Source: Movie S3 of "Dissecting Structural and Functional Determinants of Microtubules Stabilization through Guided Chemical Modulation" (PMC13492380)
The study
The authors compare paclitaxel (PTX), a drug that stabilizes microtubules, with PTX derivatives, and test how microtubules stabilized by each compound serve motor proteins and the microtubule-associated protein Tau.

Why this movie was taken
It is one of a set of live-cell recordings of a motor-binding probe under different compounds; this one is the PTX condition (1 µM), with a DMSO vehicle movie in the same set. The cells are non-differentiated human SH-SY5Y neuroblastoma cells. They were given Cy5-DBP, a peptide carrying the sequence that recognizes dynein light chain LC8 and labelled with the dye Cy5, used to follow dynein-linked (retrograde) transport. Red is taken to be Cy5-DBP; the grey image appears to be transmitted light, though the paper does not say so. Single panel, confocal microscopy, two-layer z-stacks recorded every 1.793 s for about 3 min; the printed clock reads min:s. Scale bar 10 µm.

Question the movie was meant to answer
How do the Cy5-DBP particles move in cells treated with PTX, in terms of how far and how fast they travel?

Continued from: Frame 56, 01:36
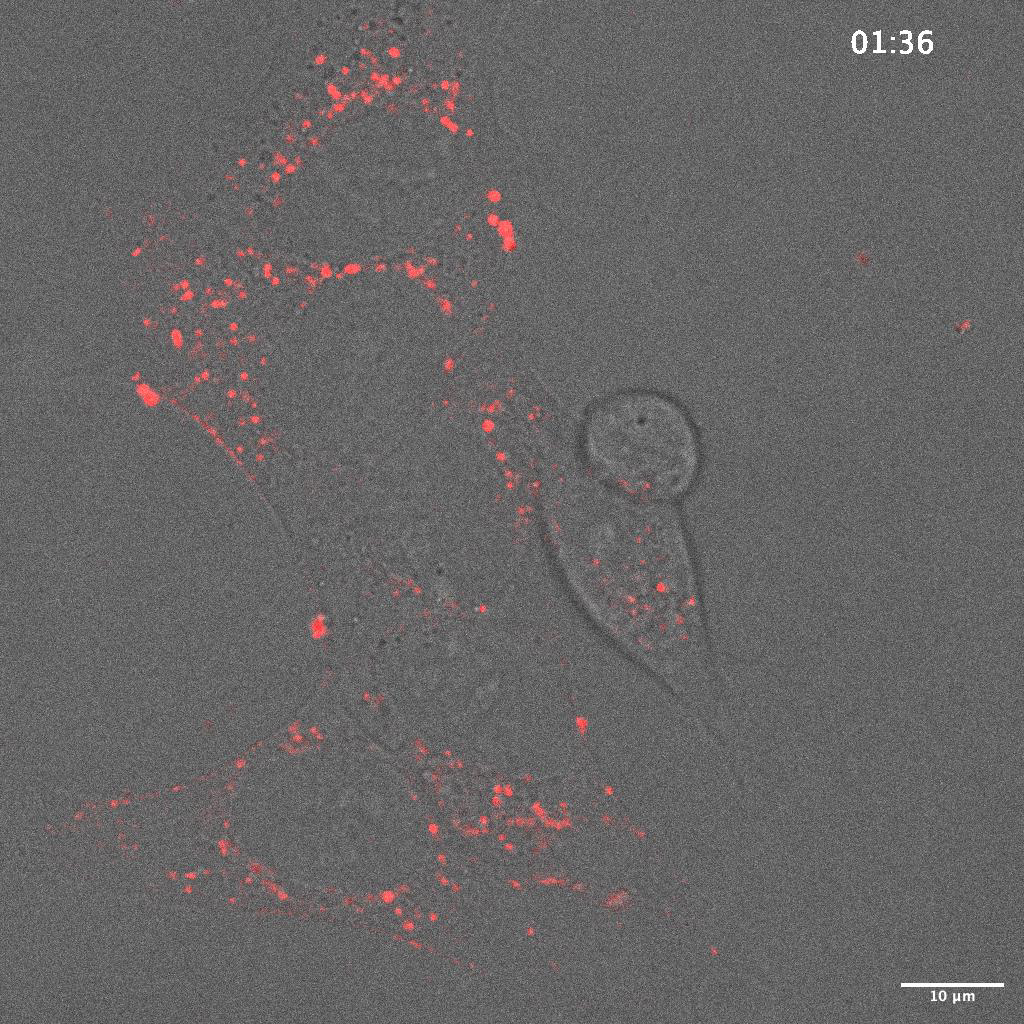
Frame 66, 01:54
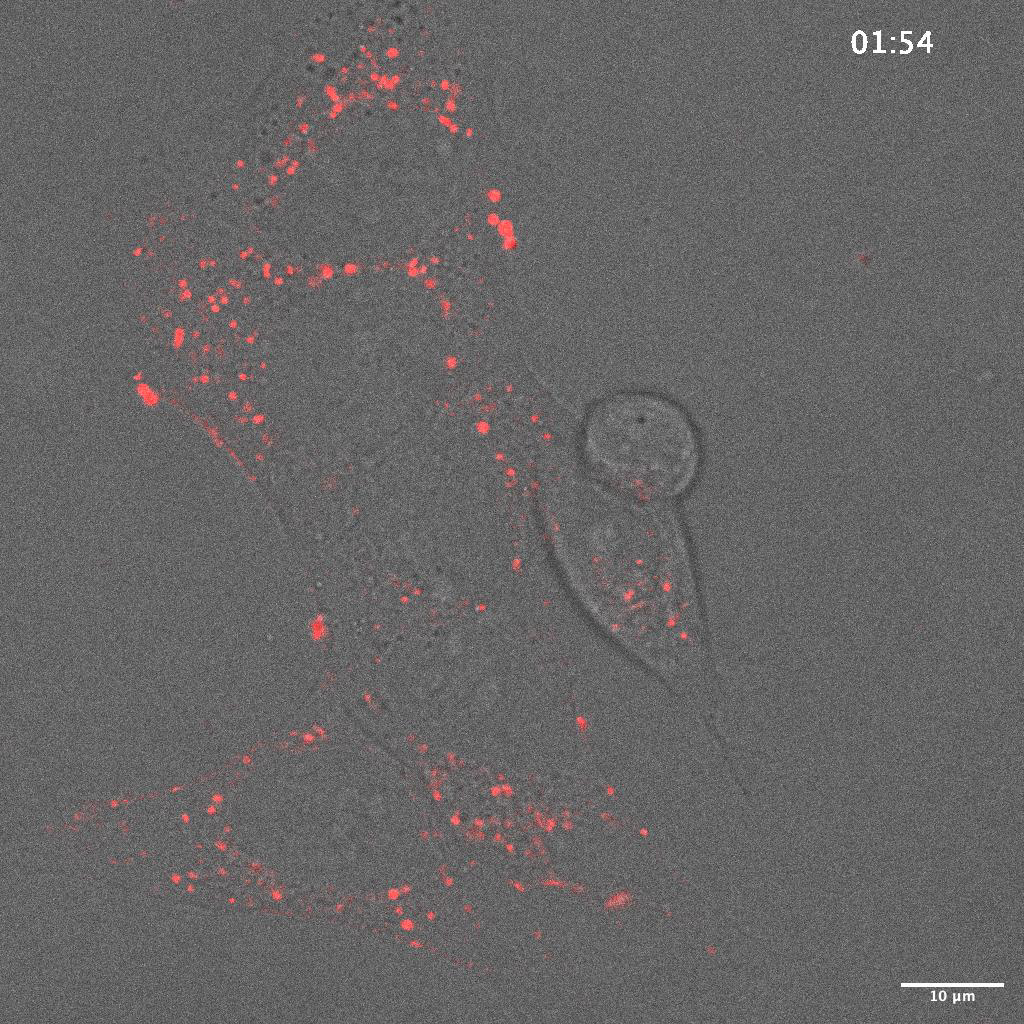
Dynein-linked cargo makes the longest run so far along the flank of the central cell that faces the spindle-shaped cell. A vesicle that had lingered beside the brighter file there sets off at about 01:43 and by 01:54 lies roughly 5 µm farther along, near the nuclear rim. It can be followed from frame to frame at about 0.4–0.5 µm/s, dimming around 01:50 and brightening again, probably as it dips out of focus. A faint stationary patch lies on its route, which leaves a little doubt about identity, but steady progress past unmoving neighbours strongly suggests motor transport. It runs along the rim rather than straight to or from the nucleus, so its direction cannot be assigned to dynein or kinesin.

In the cell bordering the lowest one, the oblique band of crowded vesicles persists until about 01:50, then loosens into separate puncta. Lasting some 15 s, it may mark a shared track or organelle border. The lowest cell's upper-margin group, which had loosened, gathers again within about 1 µm.

Elsewhere cargo under paclitaxel keeps regrouping locally, while the large margin clumps and the row between the upper cells remain nearly fixed.

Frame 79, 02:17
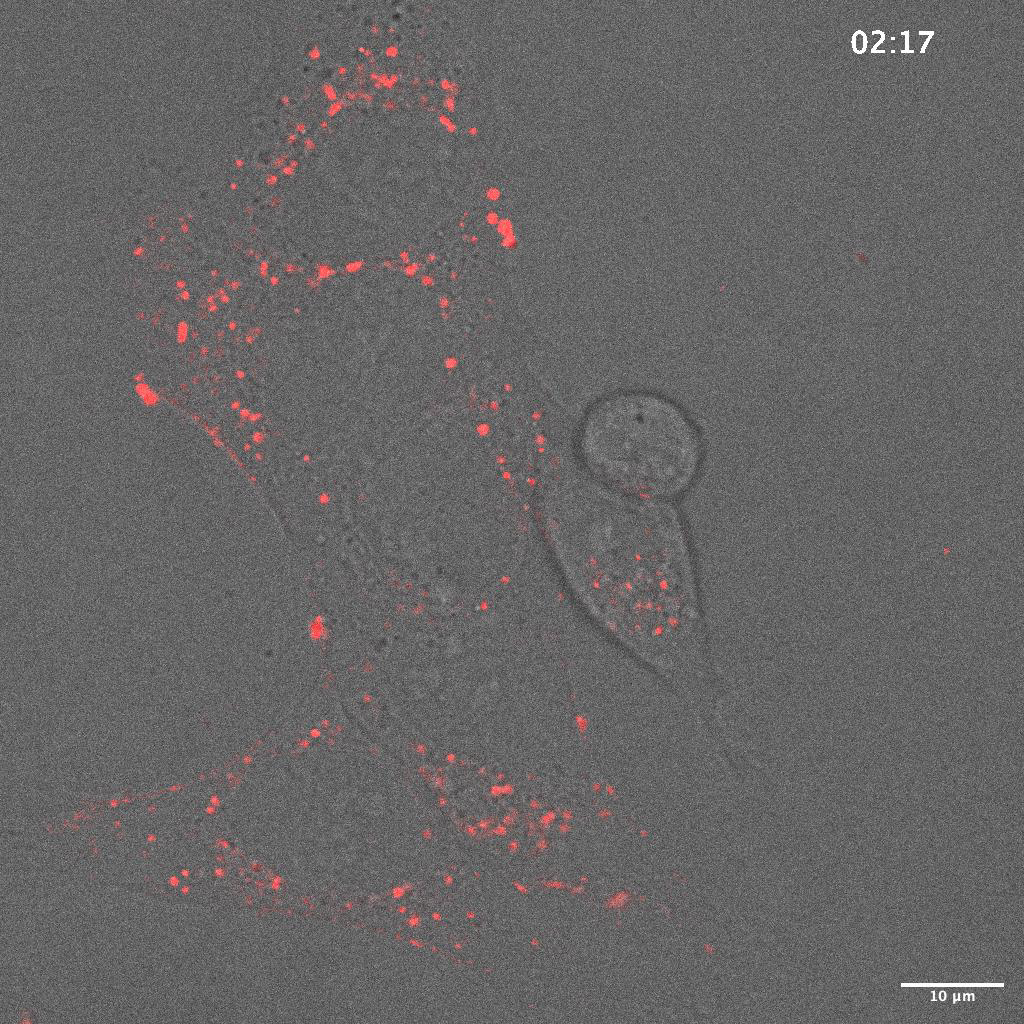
Dynein-linked cargo continues its run along the central cell's nuclear rim, then stops. The vesicle from the flank facing the spindle-shaped cell goes about 1.9 µm farther by 01:57, near 0.5 µm/s, then dims as it curves around the rim. That makes roughly 7 µm in about 15 s. A punctum lies close to that point from 02:10 to 02:17, with little net progress. If it is the same vesicle, a motor-driven run ended in a pause, though the dimming leaves its identity uncertain.

In the tapering end of the lowest cell, two vesicles now run toward the tip, away from the nucleus. One holds still until about 01:55, then covers some 2.7 µm in 7 s; the other creeps about 3.4 µm from 02:02 to 02:17, near 0.25 µm/s. Early in the recording a vesicle travelled the opposite way in this process, so cargo carrying the probe moves in both directions there, and Cy5-DBP does not mark retrograde movement alone.

At the base of the central cell's outer lobe, a faint patch brightens into a distinct vesicle by 02:10 and shifts only about 0.5 µm, so it probably rose into focus. The large clumps hold.

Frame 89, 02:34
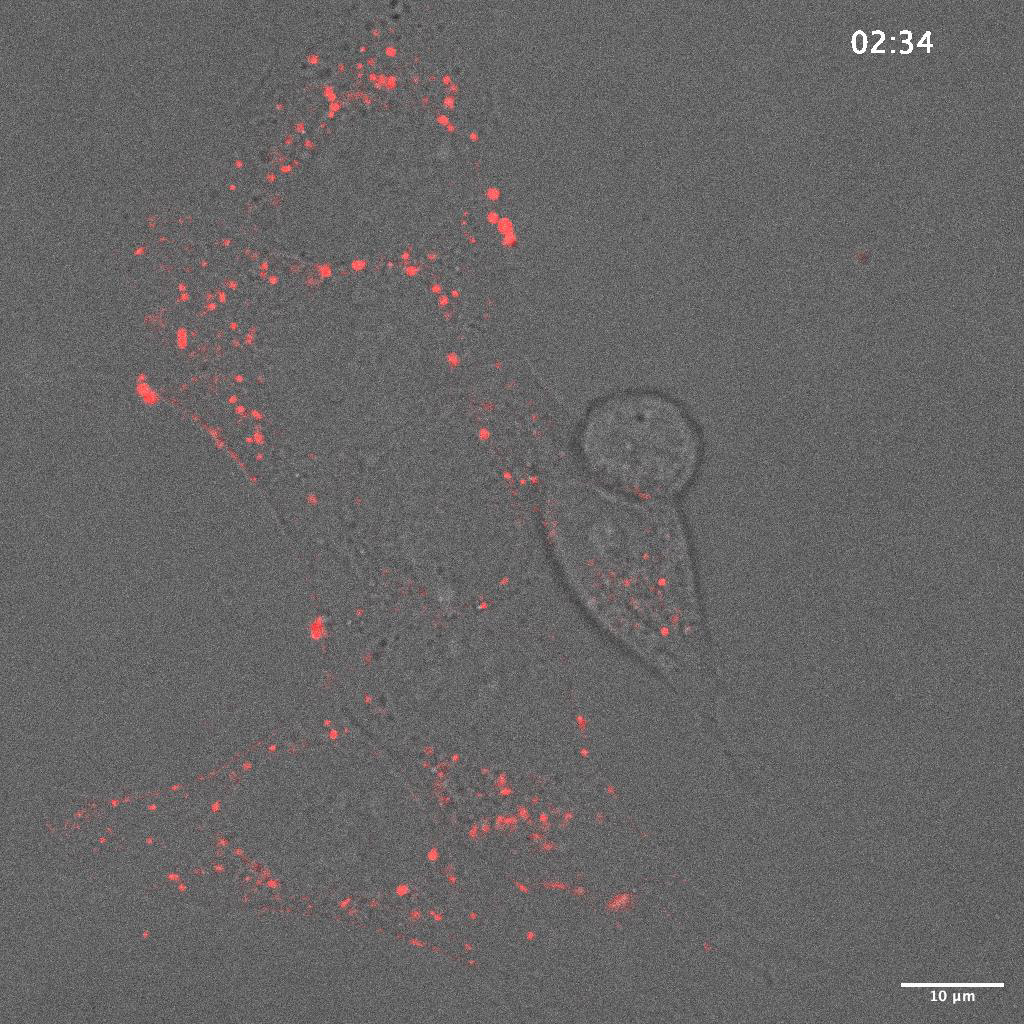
Dynein-linked cargo enters the most active stretch of the recording, with several directed runs at once. Along the margin of the cell bordering the lowest one, a vesicle leaves its stationary neighbour at about 02:18, covers some 2 µm by 02:25, pauses, then jumps a further 2 µm toward the fixed clump by 02:32, near 0.6 µm/s, and stops again. On the central cell's flank facing the spindle-shaped cell, another waits until 02:27, then runs about 3.5 µm in 7 s, passing a still vesicle. Motors engaging between pauses explain this selective movement better than cell drift.

Along the lowest cell's upper margin, two vesicles that lay together separate in opposite directions, one about 3 µm toward the tapering end and the other about 2 µm the other way. Opposed motors, or microtubules of mixed polarity, must serve the same stretch of cytoplasm.

Beside the neighbouring nucleus, crowded vesicles form a row from about 02:22 to 02:34. It lies several micrometres from the earlier band, so it is not the same alignment, but it too may mark a microtubule bundle or organelle border. The vesicle at the base of the outer lobe steps about 1 µm outward. The punctum on the central nuclear rim stays paused, and the large clumps hold.

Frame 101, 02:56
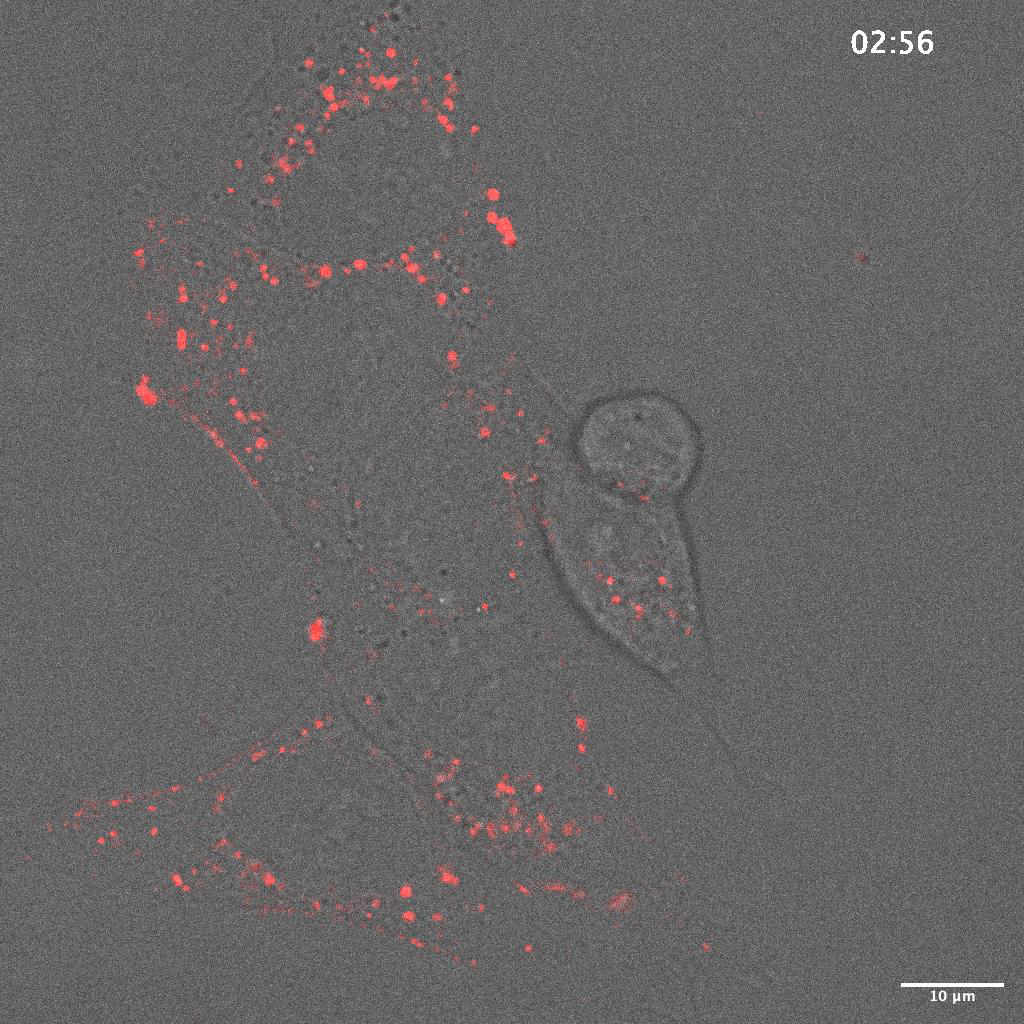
Dynein-linked cargo on the central cell's nuclear rim now appears to reverse direction. The paused vesicle there moves about 1.4 µm toward its stationary neighbour by 02:38, waits until about 02:45, then returns slightly past its starting point by 02:48. If it is one vesicle, each leg averages roughly 0.4 µm/s, and neither cell drift nor free diffusion explains the pattern well. Dynein and kinesin alternating on one track would, as would one motor switching between oppositely oriented microtubules, so the probe alone cannot make a move "retrograde".

Beside the lowest cell's nucleus, another vesicle travels about 2 µm in 7 s, reaches a pair of nearly stationary vesicles and stays with them, probably docked or obstructed. The crowded row loosens and re-forms nearby, again suggesting a shared bundle or organelle border.

The large clumps still hold. Over nearly three minutes on paclitaxel, cargo makes short, pausing runs. Whether this differs from untreated cells needs the DMSO movie.

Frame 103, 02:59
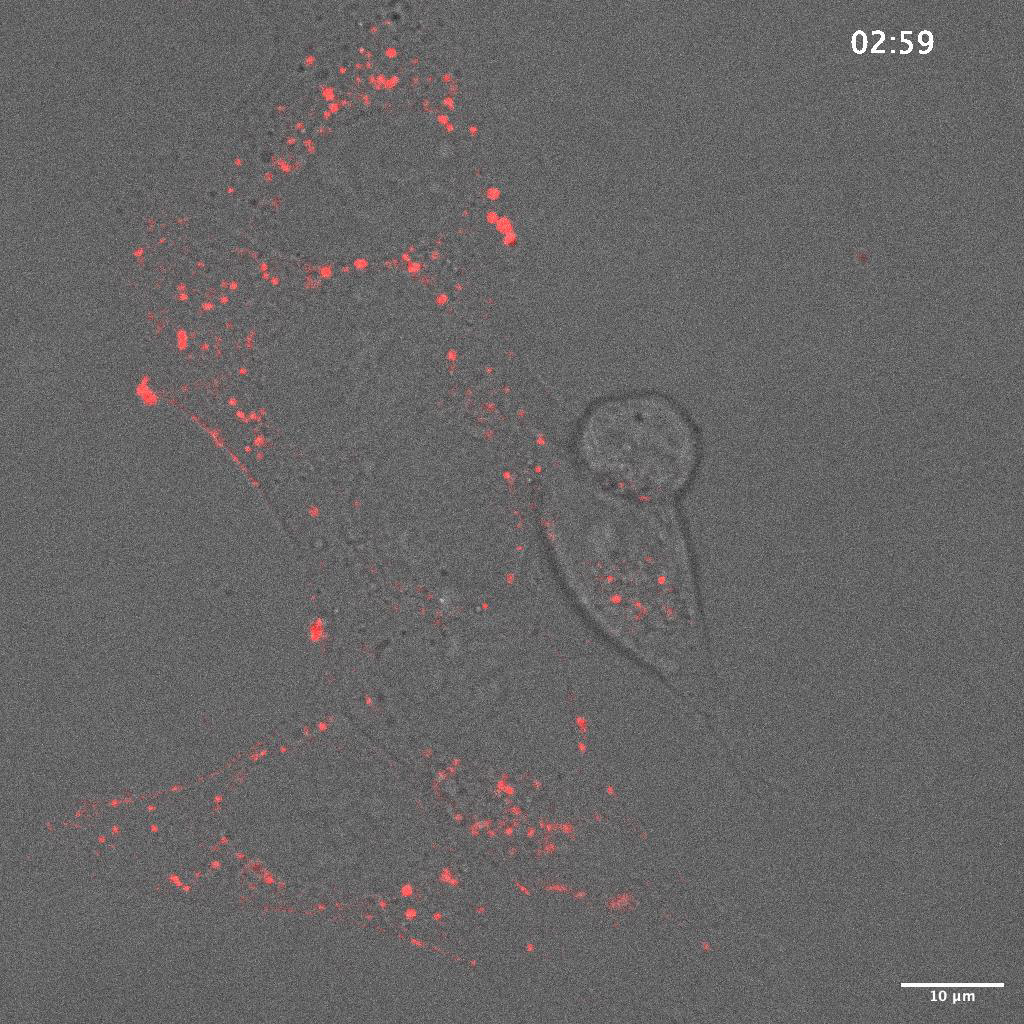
Dynein-linked cargo ends the recording much as it began, with a few vesicles shifting while their neighbours hold still. At the border between the central and spindle-shaped cells, one vesicle moves about 1 µm in the same direction over these 3 s, near 0.3 µm/s, while the vesicle beside it barely moves. That selectivity argues against cell drift and suits a brief motor pull, though the step is too short to exclude local jostling.

Near the central cell's free margin, a faint vesicle brightens steadily while shifting about 0.7 µm, probably rising into focus as it creeps. The vesicle that reversed on the nuclear rim moves only about 0.4 µm. In the cell bordering the lowest one, the crowded row tightens again, consistent with a recurring structural guide.

The large clumps remain fixed. Cargo thus moves under paclitaxel mostly in short, interrupted steps, with clearer excursions of about 2–4 µm, and one of about 7 µm, near 0.3–0.6 µm/s. The clearest runs and reversals go both ways along the same cell processes. These examples are not population averages, and any drug effect requires DMSO comparison.

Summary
In SH-SY5Y cells, dynein and kinesins can pull vesicles in opposite directions along microtubules, which paclitaxel stabilizes by suppressing shrinkage. Cy5-DBP, which should report LC8-associated cargo, sits in puncta that are probably vesicles. They crowd around nuclei and extend to cell margins. Throughout the three minutes most puncta jostle locally, and the large margin clumps hold nearly fixed.

A minority make short, interrupted runs from the first seconds onward. In the lowest cell's tapering end a vesicle runs inward at 00:05–00:12, others run outward at 01:55–02:17, and one goes out and back at 01:06–01:13. A cluster in the central cell's outer lobe moves inward by about 6 µm in two bouts, 00:30–00:47 and 01:10–01:24, then mostly pivots. The longest continuous run, about 7 µm, follows the central cell's flank at 01:43–01:57. Several runs coincide at 02:18–02:34, including two vesicles parting in opposite directions, and a vesicle on the central nuclear rim seems to reverse at 02:34–02:48. Pauses followed by selective movement suggest intermittent motor engagement. Purified dynein and kinesin sharing a vesicle also produce runs, pauses and reversals (PMC10662051). With microtubules unlabelled, neither motor nor polarity can be assigned here.

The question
The movie answers partly. In automatic tracks, net displacement over 10.5 s has a median near 0.2 µm, and only about 7% of these displacements exceed 1 µm. The clearer excursions cover about 2–4 µm, and one about 7 µm, at roughly 0.3–0.6 µm/s while moving, with brief steps near 0.9 µm/s. I saw no sustained run at 1 µm/s, but at 1.8 s per frame the tracking would link steps faster than about 0.7 µm/s poorly, and crowding and focus changes also break tracks. Runs go both ways, so the probe does not show retrograde movement alone.

In the single DMSO movie the same tracking gives slightly larger displacements (mean 0.39 against 0.34 µm over 10.5 s; about 10% above 1 µm) and similar run speeds (median 0.19 against 0.21 µm/s, pauses included). The direction agrees with the study's reported reduction of about 20% in displacement without a speed change. One field per condition, with overlapping uncertainty, cannot establish it alone.

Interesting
1. The margin clumps barely move (00:00–02:59). They could be anchored organelles or probe aggregates stuck to the surface; a cell-free punctum beyond the rounded cell also stays nearly fixed. The DMSO movie has similar margin clumps that move little, so they need not be a drug effect. Confidence is high for immobility, low for cause. Quenching extracellular Cy5 and adding membrane and lysosome markers would separate these.

2. A thin line of Cy5-DBP follows the outer lobe's free edge. Its lower part strengthens more than twofold by 02:59, although total Cy5 signal falls by about 20%, so bleaching works against the change. The peptide may bind the plasma membrane or enter cortical structures, though focus could sharpen the line. Confidence is high for the brightening, low for real accumulation. A membrane dye, deeper z-stacks and a peptide that cannot bind LC8 would test this.

3. The rounded cell changes from a smooth outline at 00:00 to a slightly flattened, more angular one by 02:59. Cortical contraction, early respreading or drug stress could explain it. Confidence is moderate for the change, low for cause. Longer recording with DNA, actin and caspase reporters, alongside DMSO controls, would distinguish them.

